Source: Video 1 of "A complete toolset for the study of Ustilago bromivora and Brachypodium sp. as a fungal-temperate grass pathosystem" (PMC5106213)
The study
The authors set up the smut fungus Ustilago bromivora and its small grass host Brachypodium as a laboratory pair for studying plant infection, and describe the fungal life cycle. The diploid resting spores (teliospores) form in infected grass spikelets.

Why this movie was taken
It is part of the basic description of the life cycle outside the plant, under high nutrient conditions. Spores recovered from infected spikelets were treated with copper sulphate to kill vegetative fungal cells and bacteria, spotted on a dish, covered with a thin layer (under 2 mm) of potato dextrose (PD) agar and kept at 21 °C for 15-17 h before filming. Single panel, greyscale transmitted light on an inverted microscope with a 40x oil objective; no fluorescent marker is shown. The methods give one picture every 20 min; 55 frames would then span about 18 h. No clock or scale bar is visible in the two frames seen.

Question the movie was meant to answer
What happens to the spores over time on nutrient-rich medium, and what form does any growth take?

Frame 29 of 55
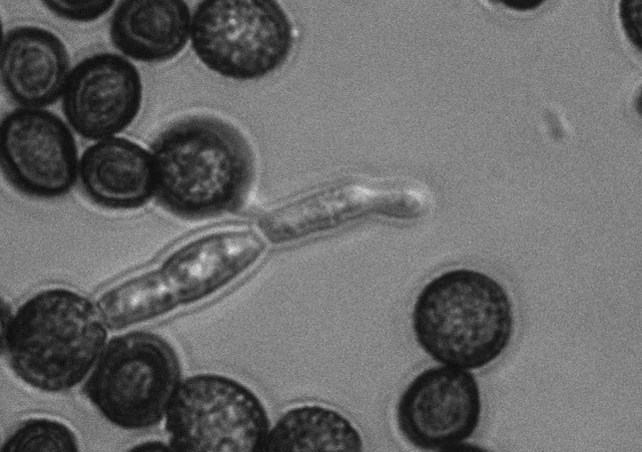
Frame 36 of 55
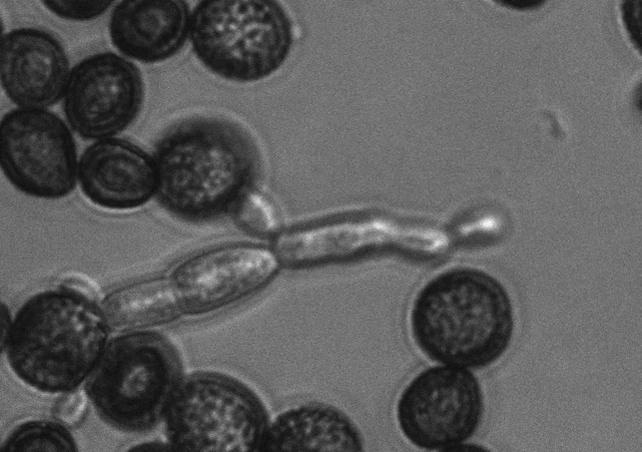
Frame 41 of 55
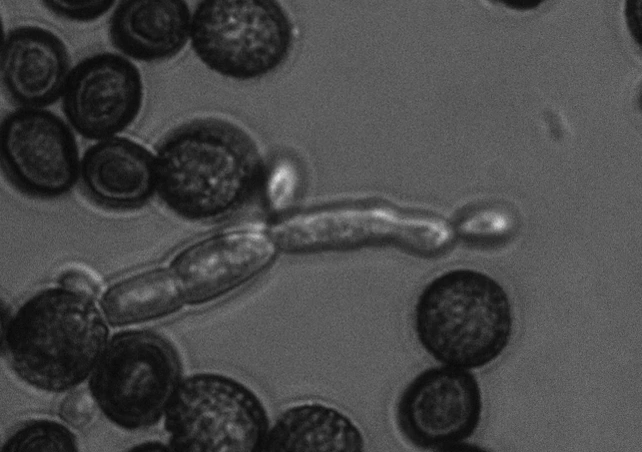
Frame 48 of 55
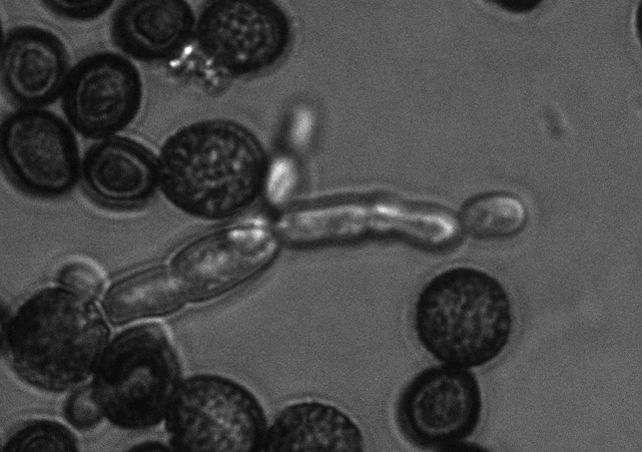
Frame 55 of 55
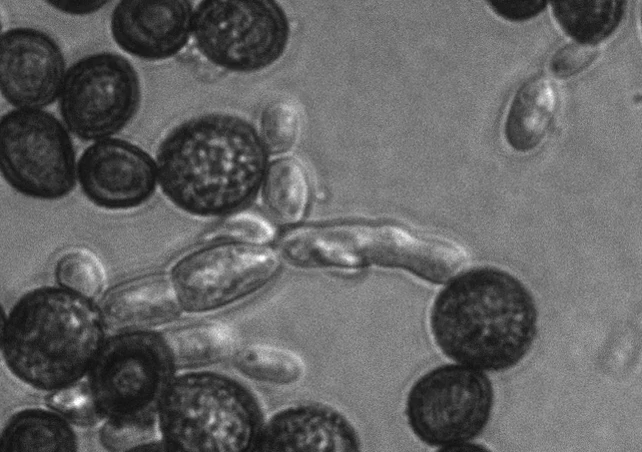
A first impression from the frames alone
Sister buds have unequal fates: the basal bud by the tube barely develops while the tip and junction buds produce daughters. Seen: the rounded body beside the tube base appears by frame 31 and keeps about the same outline for most of the remaining 8 h, enlarging only slightly at the end. The tip bud and first junction bud, of similar age, each make a daughter. The second junction bud also stays small from about 39 to 51 before swelling. Established knowledge: promycelial cells of smuts normally carry separate meiotic products. I recall, without being able to confirm it here, that this species is reported to show a strong mating-type bias in haploid cultures. Inference: unequal growth could be a direct view of meiotic products of different fitness. Simpler causes are crowding, bud age, or an elongated cell seen end-on.

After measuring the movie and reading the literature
Supposedly stalled smut bud actually keeps growing
In one germinating spore, the bud beside the germ tube's base, thought to have stalled, visibly grows to about the width of its neighbours; it only shows no daughter by the end of the film, and why is untested.

What could not be tested comes first: no cell here is genotyped, there is no depth information, and the base of the body in question is hidden. Everything below rests on one germinated spore.

A smut spore germinates into a short tube, the promycelium, whose cells bud off yeast-like sporidia. In Ustilago bromivora 225 of 225 progeny from 21 spores were MAT-1, and the authors inferred a lethal allele linked to MAT-2. The first reader proposed that a rounded body at the tube base, stalled while its sisters divided, might show such a failure directly.

The stall is not there. The body's outer edge, followed along rays from the spore, advances about 1.1 px per frame between frames 32 and 53. The microscope switched between two focal states, visible in the brightness of the septum at the tube base. Comparing only frames in the same state still gives 1.04 and 1.12 px per frame, while spore rims that do not grow give 0.04-0.21. The body ends 46-48 px wide, about as wide as the tip and first junction buds (46 and 42 px; hand-fitted). Growth is not perfectly even: about 8 of 21 px come in three steps, two of them at focus changes, and the edge is flat at 49-52. The body looks small because early on most of it lies behind the spore, and it comes into view just as the tube swings, so its age is unknown.

One part survives. Two of two comparison buds show a daughter about 17 frames (5.7 h) after appearing, close to the published culture doubling time of 5 3/4 h. The basal body shows none in at least 24 frames. It is one case, and a daughter could be hidden there. The second junction bud is only 16-17 frames old at the end, so its lack of a daughter means nothing yet.

The water-agar movie has one outgrowth at the same position, which also elongates, though it may be a mating outgrowth.

I judge the body a living, growing cell, partly hidden and perhaps seen end-on (about 75%). Whether division is delayed by crowding, hidden from view, or impaired by a MAT-2 defect is untested. Nothing shrinks or bursts. The paper already states the bias and leaves the fate of two meiotic products open. The nearest outside result that I opened is U. esculenta, where one mating type was recovered only from poorly growing sporidial clusters. What is left as new is a single bud without a visible daughter, too little for a claim.

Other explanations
(1) True delay in first division from crowding by spore and tube, as main cause: about 12%. For: tight packing, no daughter. Against: the first junction bud also pressed on a spore yet budded at 46. Untested.
(2) A MAT-2 product under the paper's haplo-lethal linkage: about 7%. For: 225 of 225 progeny of 21 spores were MAT-1, so some products must fail; no daughter seen. Against: no shrinkage or lysis, near-sister width reached. Untested, no genotype.
(3) A second tube or outgrowth of the spore itself: about 5%. Attachment is hidden. Untested.
(4) Apparent growth produced by focus or drift: about 1%. Focus does cause part of the jumps at 40 and 48, but growth persists within a focal state and controls barely move; drift was under 1 px to frame 53.

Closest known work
Nearest: PMC5106213 (source, opened). Same: species, movie, and loss of MAT-2 among progeny by PCR; doubling time 5 3/4 h. Differs: no fate of single buds.
PMC10522849 (passages opened): Ustilago esculenta; a MAT-3 haploid was obtained only from poorly growing sporidial clusters and MAT-3 is inferred to grow slowly or stop soon after germination. Same: unequal meiotic products. Differs: genotyped colonies, other species.
PMC6553529 (abstract only): Microbotryum mating-type chromosomes; context.
Nielsen 1968 and Hood and Antonovics 2000: cited by the source, not opened.
Left as new: only that one ungenotyped basal bud showed no visible daughter in 8 h; no biological claim follows.

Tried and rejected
Unconstrained halo-peak detector: locked onto noise; replaced by the angle-averaged tracker limited to +/-4 px. Lone-spore controls in checks used a wrong spore centre (350 instead of about 320 px down); a check's reading sat off the rim and a check's tracker wandered through background (0.82-1.82 px/frame). Both are discarded; a check repeats the control with the measured centre. A Laplacian sharpness measure did not separate the focal states; septum contrast did. Tracking the lower body gave opposite directions in two sectors, so no growth rate is claimed for it. Tip and junction buds were not segmented, because contrast reverses with focus; hand ellipses give size only. No repeated frames. Searches found no study following buds of a single smut promycelium; open titles and abstracts only.

